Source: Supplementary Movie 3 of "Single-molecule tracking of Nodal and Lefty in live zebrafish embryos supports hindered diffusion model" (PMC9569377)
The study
The authors track single molecules of the secreted signalling proteins Nodal (Cyclops, Squint) and Lefty (Lefty1, Lefty2) in live early zebrafish embryos, to test how they move through the extracellular space.

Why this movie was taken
It is the Squint example in a set with one movie per protein. Embryos were injected at the one-cell stage with Squint-HaloTag mRNA (1 pg) and membrane-GFP mRNA; the HaloTag was labelled with JF549 dye. Imaging was by reflected light-sheet microscopy, between the 128-cell and sphere stages. Left: single-molecule signal; small cyan marks probably show detected molecules (not explained). Right: map of detections accumulated over the movie, in a Viridis-type colour scale (dark purple few, yellow many). Outlines, drawn using the membrane-GFP signal (not shown): blue, cell-cell interfaces; red, extracellular cavities where more than two cells meet. Areas outside the outlines are not assigned to either class. One frame per 11.7 ms; printed clock 0.00 to 11.68 s. Scale bar 5 µm.

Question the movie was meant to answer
Where are Squint molecules detected, and how are detections distributed among the outlined regions over time?

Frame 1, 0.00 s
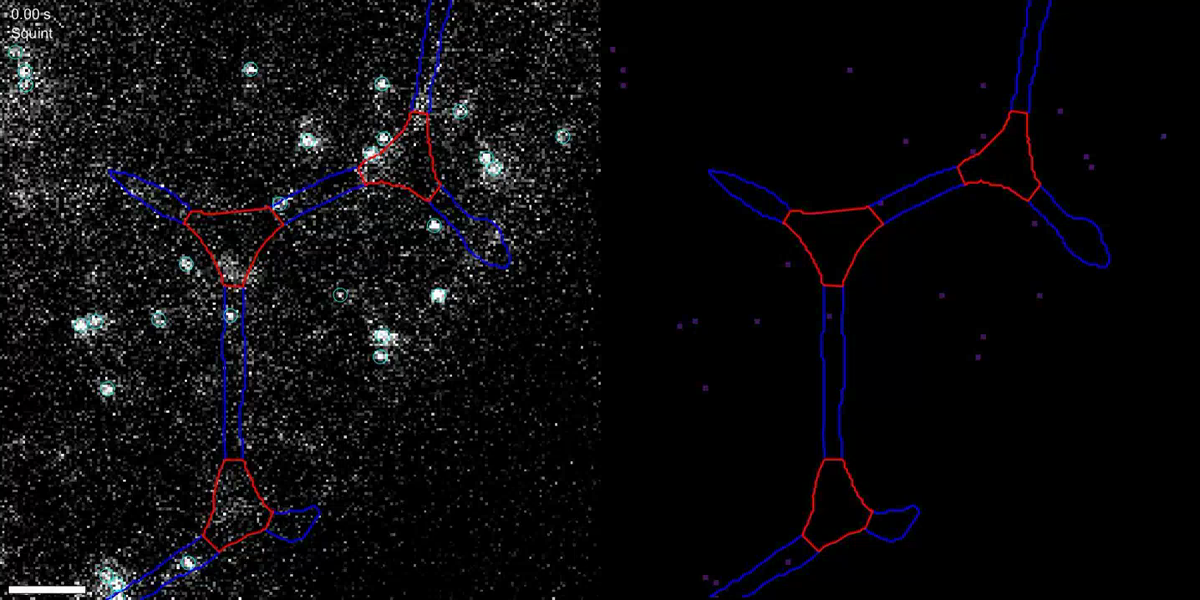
Blastomeres of the early zebrafish embryo are packed loosely, so their membranes face each other across narrow clefts that open into fluid-filled cavities where several cells meet. Squint, a Nodal ligand, is made in the secretory pathway, released into this connected space, and signals through activin-type receptors with the co-receptor Oep, helping to specify mesoderm and endoderm. How far it spreads should depend on how freely it diffuses in fluid and how often cell surfaces hold or internalise it. Molecules held at membranes should build up detections along interfaces, whereas freely diffusing ones should also explore cavities, often too fast to form sharp spots. Because the mRNA was injected at the one-cell stage, the movie tests mobility and location, not spread from a natural source.

At this moment Squint appears as roughly two dozen separate spots, sparse enough to resolve individually, as the low mRNA dose intended. Only a few lie in or on the edges of interfaces, and one sits at the rim of the upper cavity; most are in unassigned areas, probably inside cells in vesicles, or on membrane outside the outlined contacts. Diffuse haze in parts of the cavities could be fast molecules blurred during exposure, or background. The accumulated map holds only this first set, so no regional preference can be read yet.

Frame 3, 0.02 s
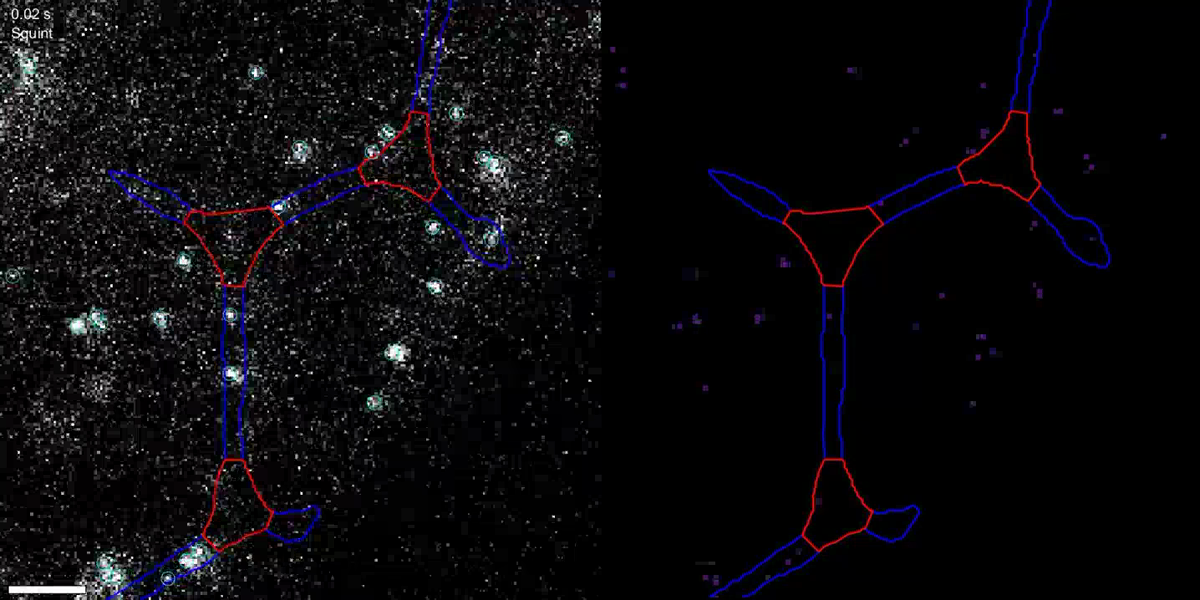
Squint already seems to show two kinds of mobility within two frames, about 23 ms. One spot in the long interface and another where an interface meets the left cavity hardly move, as expected for molecules held at a cell surface, though so short a time cannot prove binding. New spots appear in the long interface, near the lower cavity and in the right-hand interface. They could have diffused along the cleft or entered the focal plane, since a molecule moving at several µm²/s covers around a micrometre in this time.

The haze at the lower tip of the left cavity has gone, which favours a fast, blurred molecule over fixed background. Some unassigned spots stay put, but one may have shifted about half a micrometre, too far for motor-driven vesicles, so my vesicle reading cannot cover all of them; some may be mobile molecules or ones on membrane outside the outlines. The accumulated map is still too sparse to show a preference.

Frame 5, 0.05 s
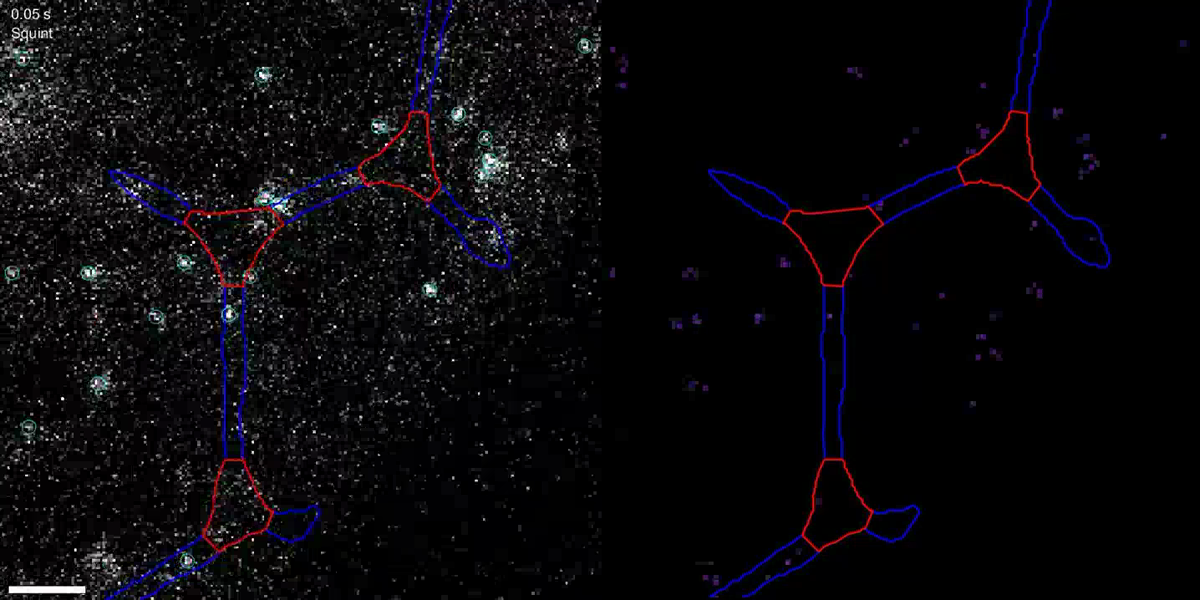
Squint's population turns over quickly while a minority stays in place. One molecule in the upper part of the long interface and one where an interface meets the left cavity remain within a pixel or two, consistent with brief retention at a cell surface. The lower molecule in the long interface is gone, one of two near the lower cavity is lost, and a new detection sits on the left cavity's lower edge. Losses within 23 ms could mean diffusion along the cleft or out of focus, but bleaching or blinking would look the same.

Outside the outlines, several spots persist, yet some of the brightest vanish and a diffuse patch is replaced by a sharp spot, perhaps a molecule slowing or entering focus. This further weakens my vesicle reading: some of these molecules may instead diffuse in the ER lumen or on membrane lying obliquely in the plane. Cavity interiors still yield almost no detections, but the map is too sparse to distinguish avoidance from motion blur.

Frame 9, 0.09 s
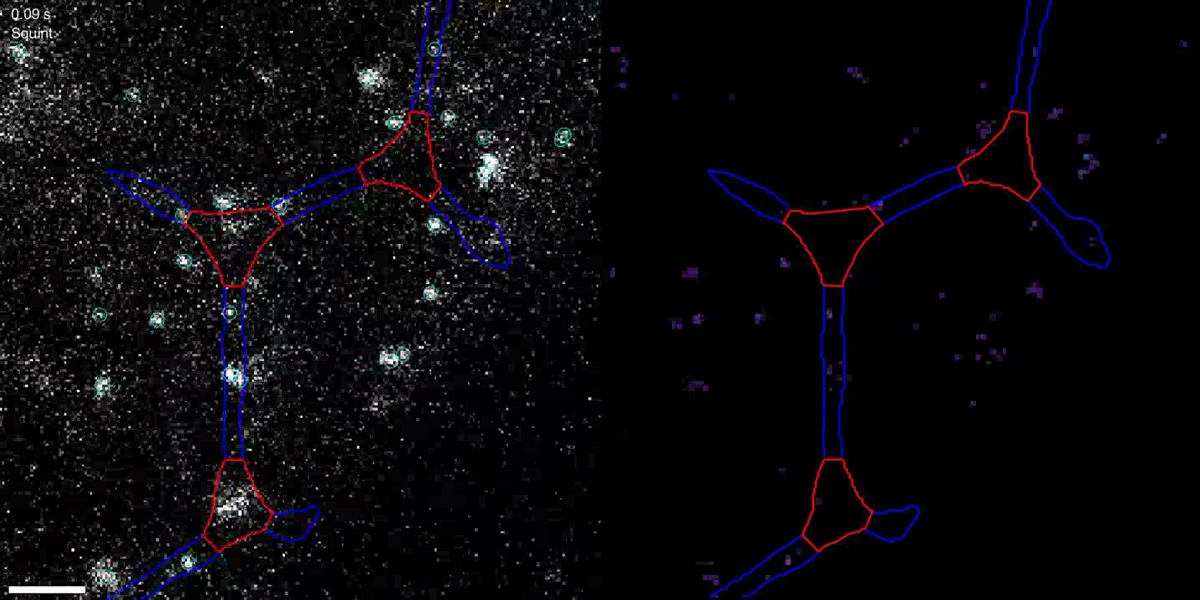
Squint now appears in a fast form inside the cavities and a slower form along the cell contacts. In the lower cavity a diffuse cloud builds over about 40 ms, without being marked as a detection, and weaker haze appears near the upper edge of the left cavity. A molecule diffusing at tens of µm²/s would smear over a micrometre or two in one exposure, so this is probably free Squint in the fluid, although out-of-focus molecules could look similar. The map therefore probably undercounts cavities, and their emptiness should not be read as avoidance.

In the long interface, an elongated smear midway gives way to a compact bright spot, as if a molecule slowed or was captured at a membrane, though it could be a different molecule. The upper spot there loses its mark, then returns fainter at the same place, so blinking or intermittent detection fits better than continuous holding. The spot in the contact below the lower cavity stays put, as do several unassigned ones.

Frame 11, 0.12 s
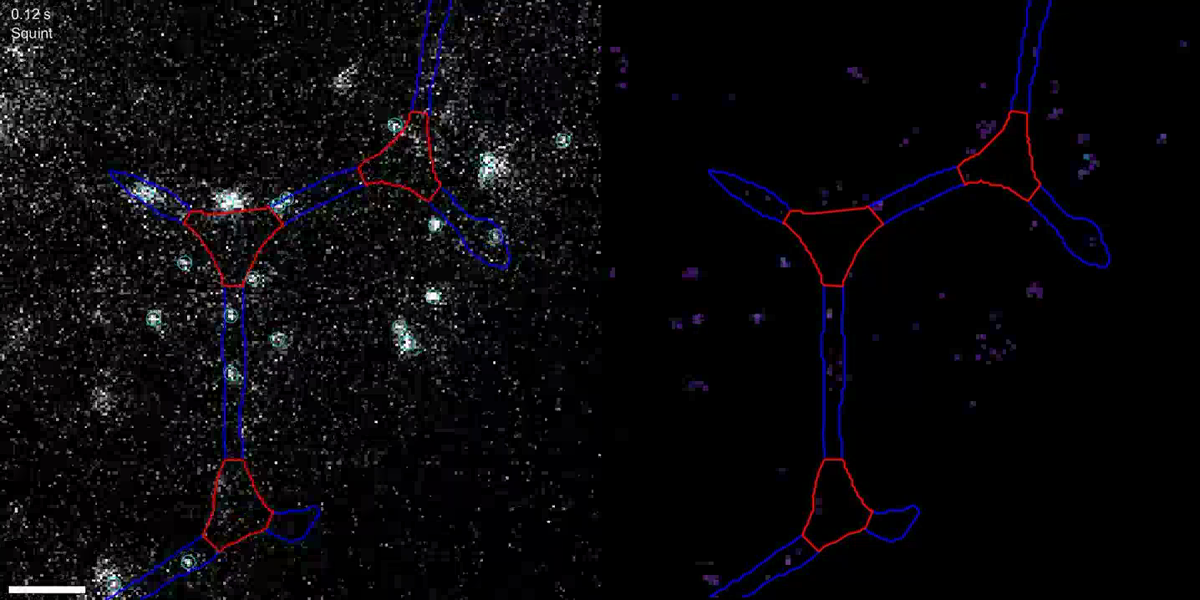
Squint in the lower cavity was transient: the cloud there has dispersed within about 23 ms, as expected if fast molecules diffused away through the fluid or out of focus, and hard to reconcile with fixed background. A stretched patch of signal now lies along the upper-left contact, probably a mobile molecule whose blur is elongated by the narrow cleft. The spot formerly at that contact's junction with the left cavity is gone, but the patch lies over 2 µm away, so I cannot say they are the same molecule.

Slower Squint remains on the contacts. Both positions in the long interface are still occupied, as is the spot below the lower cavity, consistent with brief holding at membranes. The lower position in the long interface has dimmed from two adjacent detections to one, so the bright spot I read as possible capture may have been two molecules, one since bleached or departed. The map still shows no clear preference.

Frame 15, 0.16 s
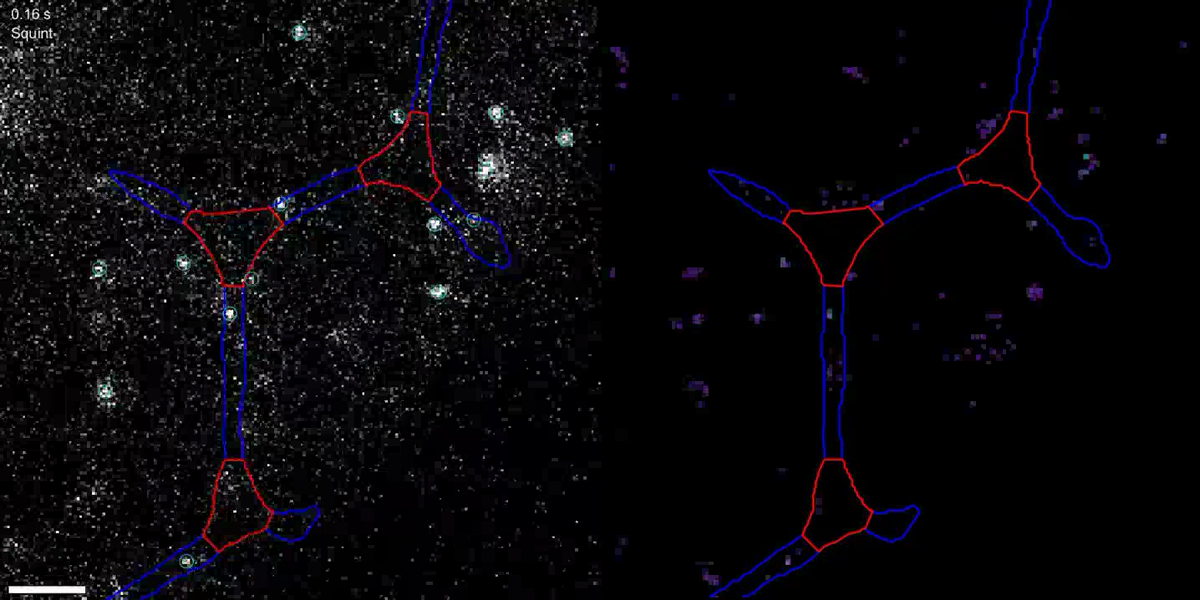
Squint's fast and slow forms separate more clearly here. Bright signal just outside the left cavity's upper edge shifts about 1 µm along it and then vanishes, and the patch in the upper-left contact is lost too, consistent with mobile molecules skirting cell surfaces before diffusing away. The lower molecule in the long interface blurs, then disappears, perhaps released into the cleft, though another molecule passing through would look similar.

The upper molecule there remains, as do those where the left cavity meets the right-hand contact and below the lower cavity. Persistence for tens of milliseconds fits brief membrane holding but does not identify a receptor.

An unassigned pair appears about 2 µm away after 23 ms, then only haze remains. If these are the same molecules, that is too fast for the ER or membrane motion I suggested, and points to free diffusion in fluid. One blurred molecule may also yield several detections, so the map can overcount as well as miss fast Squint.

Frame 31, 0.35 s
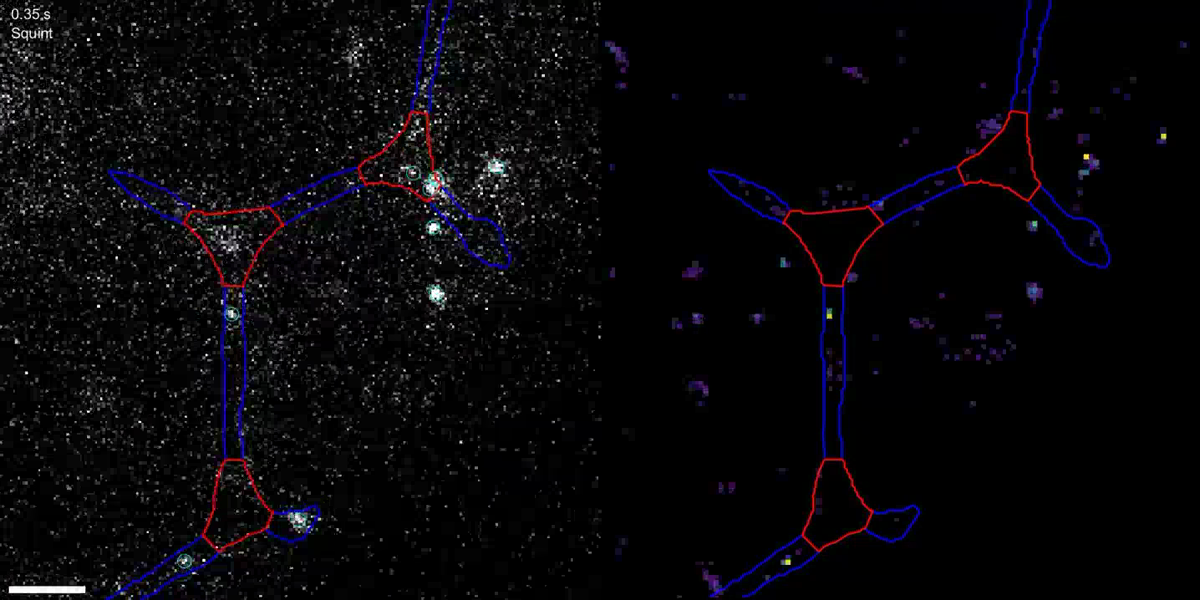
Squint's slow form now stands out by its dwell time. The upper molecule in the long interface and the one in the contact below the lower cavity are still within about a pixel of where they were 0.2 s ago, although the first briefly lost its mark. A freely diffusing protein would have moved several micrometres, so these are probably held at cell membranes, though by what remains unknown. Other held molecules were lost, including the one beside the left cavity's right-hand contact.

Meanwhile unmarked clouds came and went inside the left and lower cavities within tens of milliseconds, confined by the cell borders, strengthening the reading of fast Squint in fluid. New signal fills the short contact beside the lower cavity, and a compact cluster sits at the upper cavity's edge.

The map's first hot pixels lie at both held positions, but also in unassigned areas, where slow Squint may be in vesicles or on unoutlined membrane. They reflect repeated counts of stationary molecules, not more molecules.

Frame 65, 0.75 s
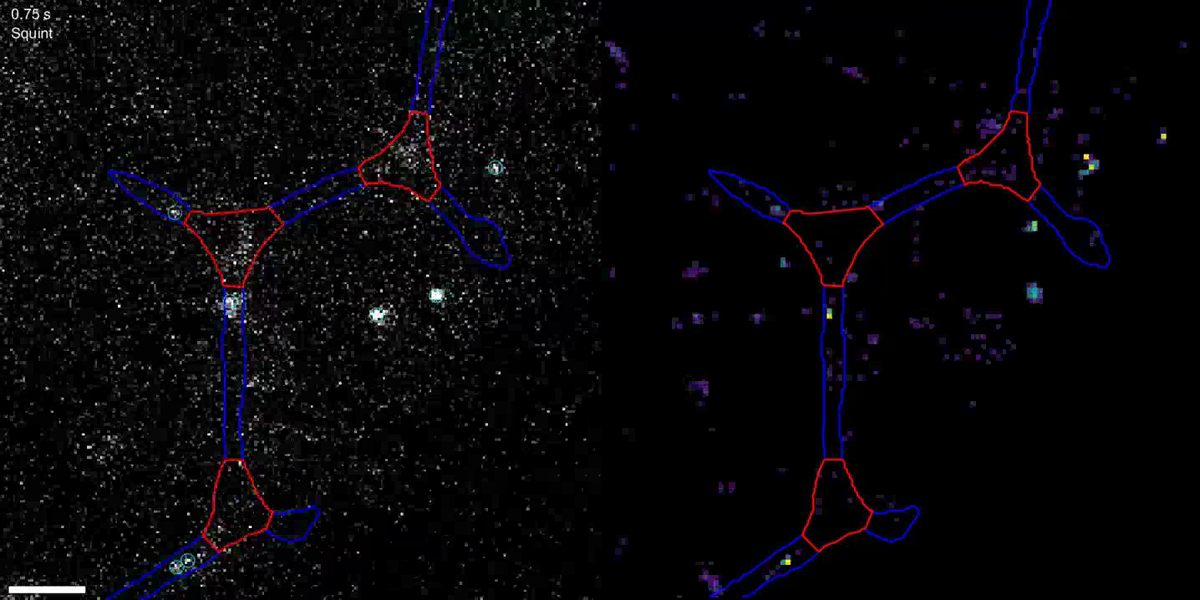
Squint's slow form now persists on the contacts for most of a second, while molecules in the cavities still come and go. The molecule in the contact below the lower cavity stays put throughout, joined at the end by a second detection close by. The upper one in the long interface holds to within about a pixel until at least 0.68 s; the signal then lies about 0.7 µm nearer the left cavity, where haze has appeared. It may have been released, or another molecule may have entered the cleft. A new site in the upper-left contact is detected intermittently, so blinking or rebinding is possible.

The upper cavity's cluster disperses within about 70 ms, but single detections follow at scattered positions inside it, so cavities are entered, not avoided.

One bright unassigned molecule also persists but wanders back and forth by several tenths of a micrometre, suggesting confinement in a compartment or on membrane, not tight anchoring. The map still mainly reflects these long-lived molecules.

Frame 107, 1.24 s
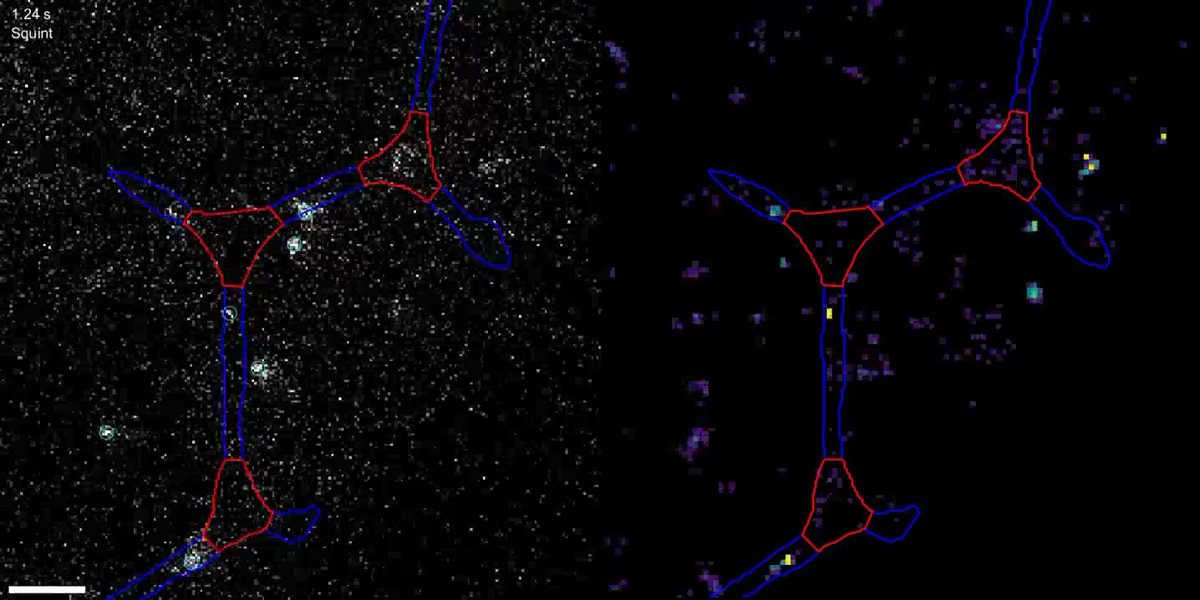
Squint keeps being held at the same few contact sites, while each cavity is visited and vacated within about 0.1 s. The upper site in the long interface, unmarked at 0.84 s, is detected again from 0.91 s at its original position and is still occupied now. That weakens my suggestion of release: the displaced signal at 0.75 s was more likely a passing molecule, with the held one blinking or rebinding. The upper-left contact also flickers at one place, and the site below the lower cavity persists. All three positions brighten on the map, whereas the cavities gain only scattered counts from brief clouds and spots.

Outside the outlines, two bright molecules vanish by 0.84 s, by bleaching or departure. One newcomer jitters within about 1 µm for over 0.3 s, suggesting confinement. Another apparently moves about 2 µm toward the long interface in 0.26 s, too fast for typical vesicle transport; it may be diffusing in the ER or on unoutlined membrane.

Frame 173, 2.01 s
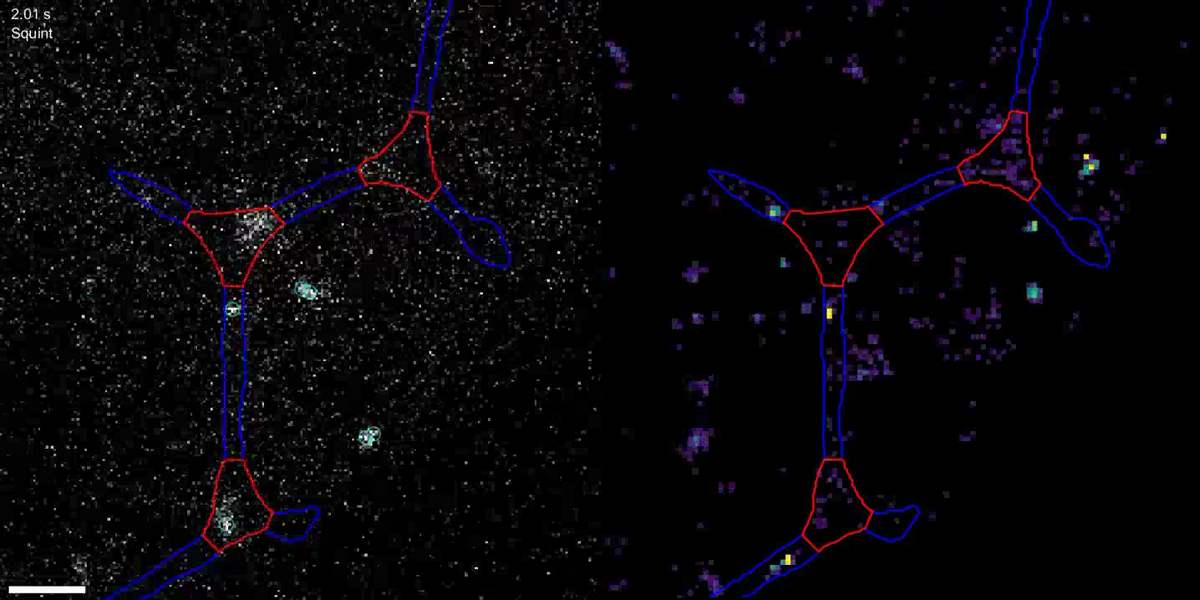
Squint's long holds on the contacts begin to end, each abruptly. The molecule below the lower cavity, present for about 1.3 s, drops to background between 1.26 and 1.29 s, as expected when a single molecule bleaches or leaves. In the upper-left contact, next to the left cavity, signal has persisted since about 0.42 s although it was marked only on and off; it disappears just as sharply at about 1.93 s, so that flicker was more likely one hold of about 1.5 s than repeated visits.

In the long interface, the faint upper signal is almost lost at 1.50 s, then from 1.64 s is brighter and about 0.3 µm nearer the left cavity. A second molecule captured nearby could explain this. However, the signal had already moved about this far and back around 0.8 s, and held Squint molecules shown elsewhere in this study drift along the cleft by about a micrometre, so one wandering molecule remains possible.

Fast Squint keeps passing through the fluid. A left-cavity cloud at 1.36 s fades by 1.64 s and another appears at 2.01 s, alongside signal in the lower cavity. A cluster stretched along the lower end of the long interface at 1.64 s is gone within 0.07 s, probably a mobile molecule in the cleft. The upper cavity fills with scattered counts, while the hottest pixels still record past dwell times.

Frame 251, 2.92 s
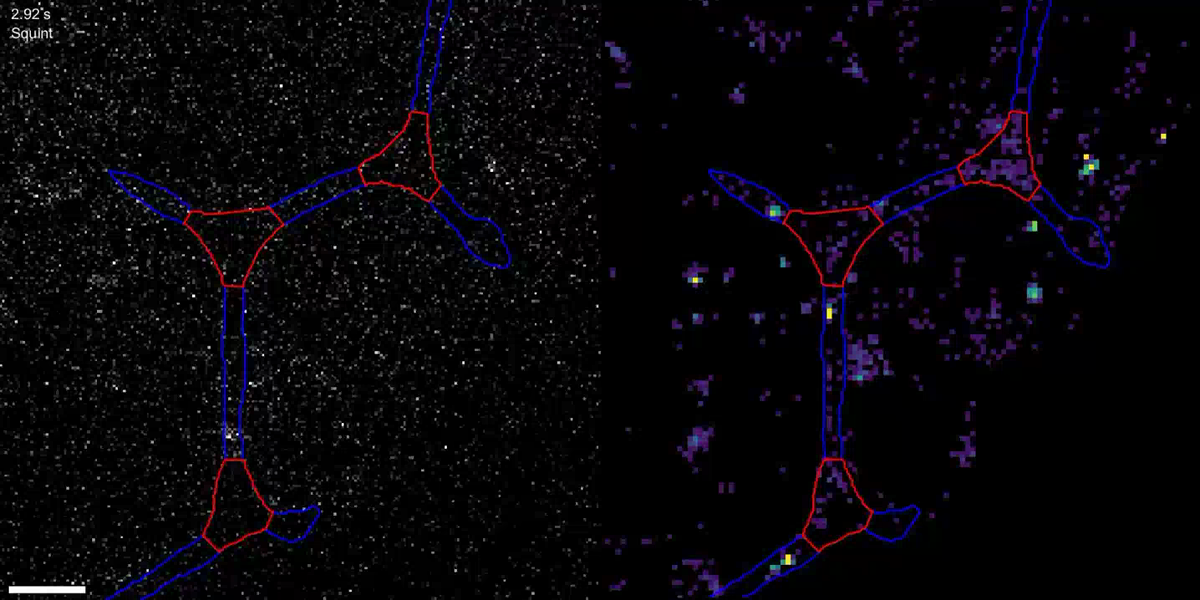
Squint's last long-held molecule on the outlined contacts disappears, leaving mostly brief visitors there. The upper site in the long interface, occupied almost without a break since the start, falls from full brightness to background between 2.25 and 2.27 s. Such a one-step loss fits a single molecule; release or bleaching could explain it.

Fast Squint still visits the cavities. A bright multi-detection cluster in the upper cavity at 2.15 s is gone 0.17 s later, a fainter spot with haze appears there at 2.48 s, and spots enter the left cavity. The map thus fills across the upper cavity and along the contact joining it to the left one, without hot pixels there, as expected for mobile molecules exploring connected fluid. One blurred cluster may still give many counts.

Outside the outlines, slow Squint outlasts the contact holds. About 9 µm to the left of the long interface, a dim, flickering signal has stayed at one place since about 1.7 s, although marked only now and then, and adds a hot pixel. Right of the upper cavity, another site visible since the start remains occupied, dim for much of this time. Vesicles or unoutlined membrane could hold them. By 2.92 s almost nothing is marked, against two dozen at the start; bleaching of the initial molecules, with only sparse replacement, probably contributes.

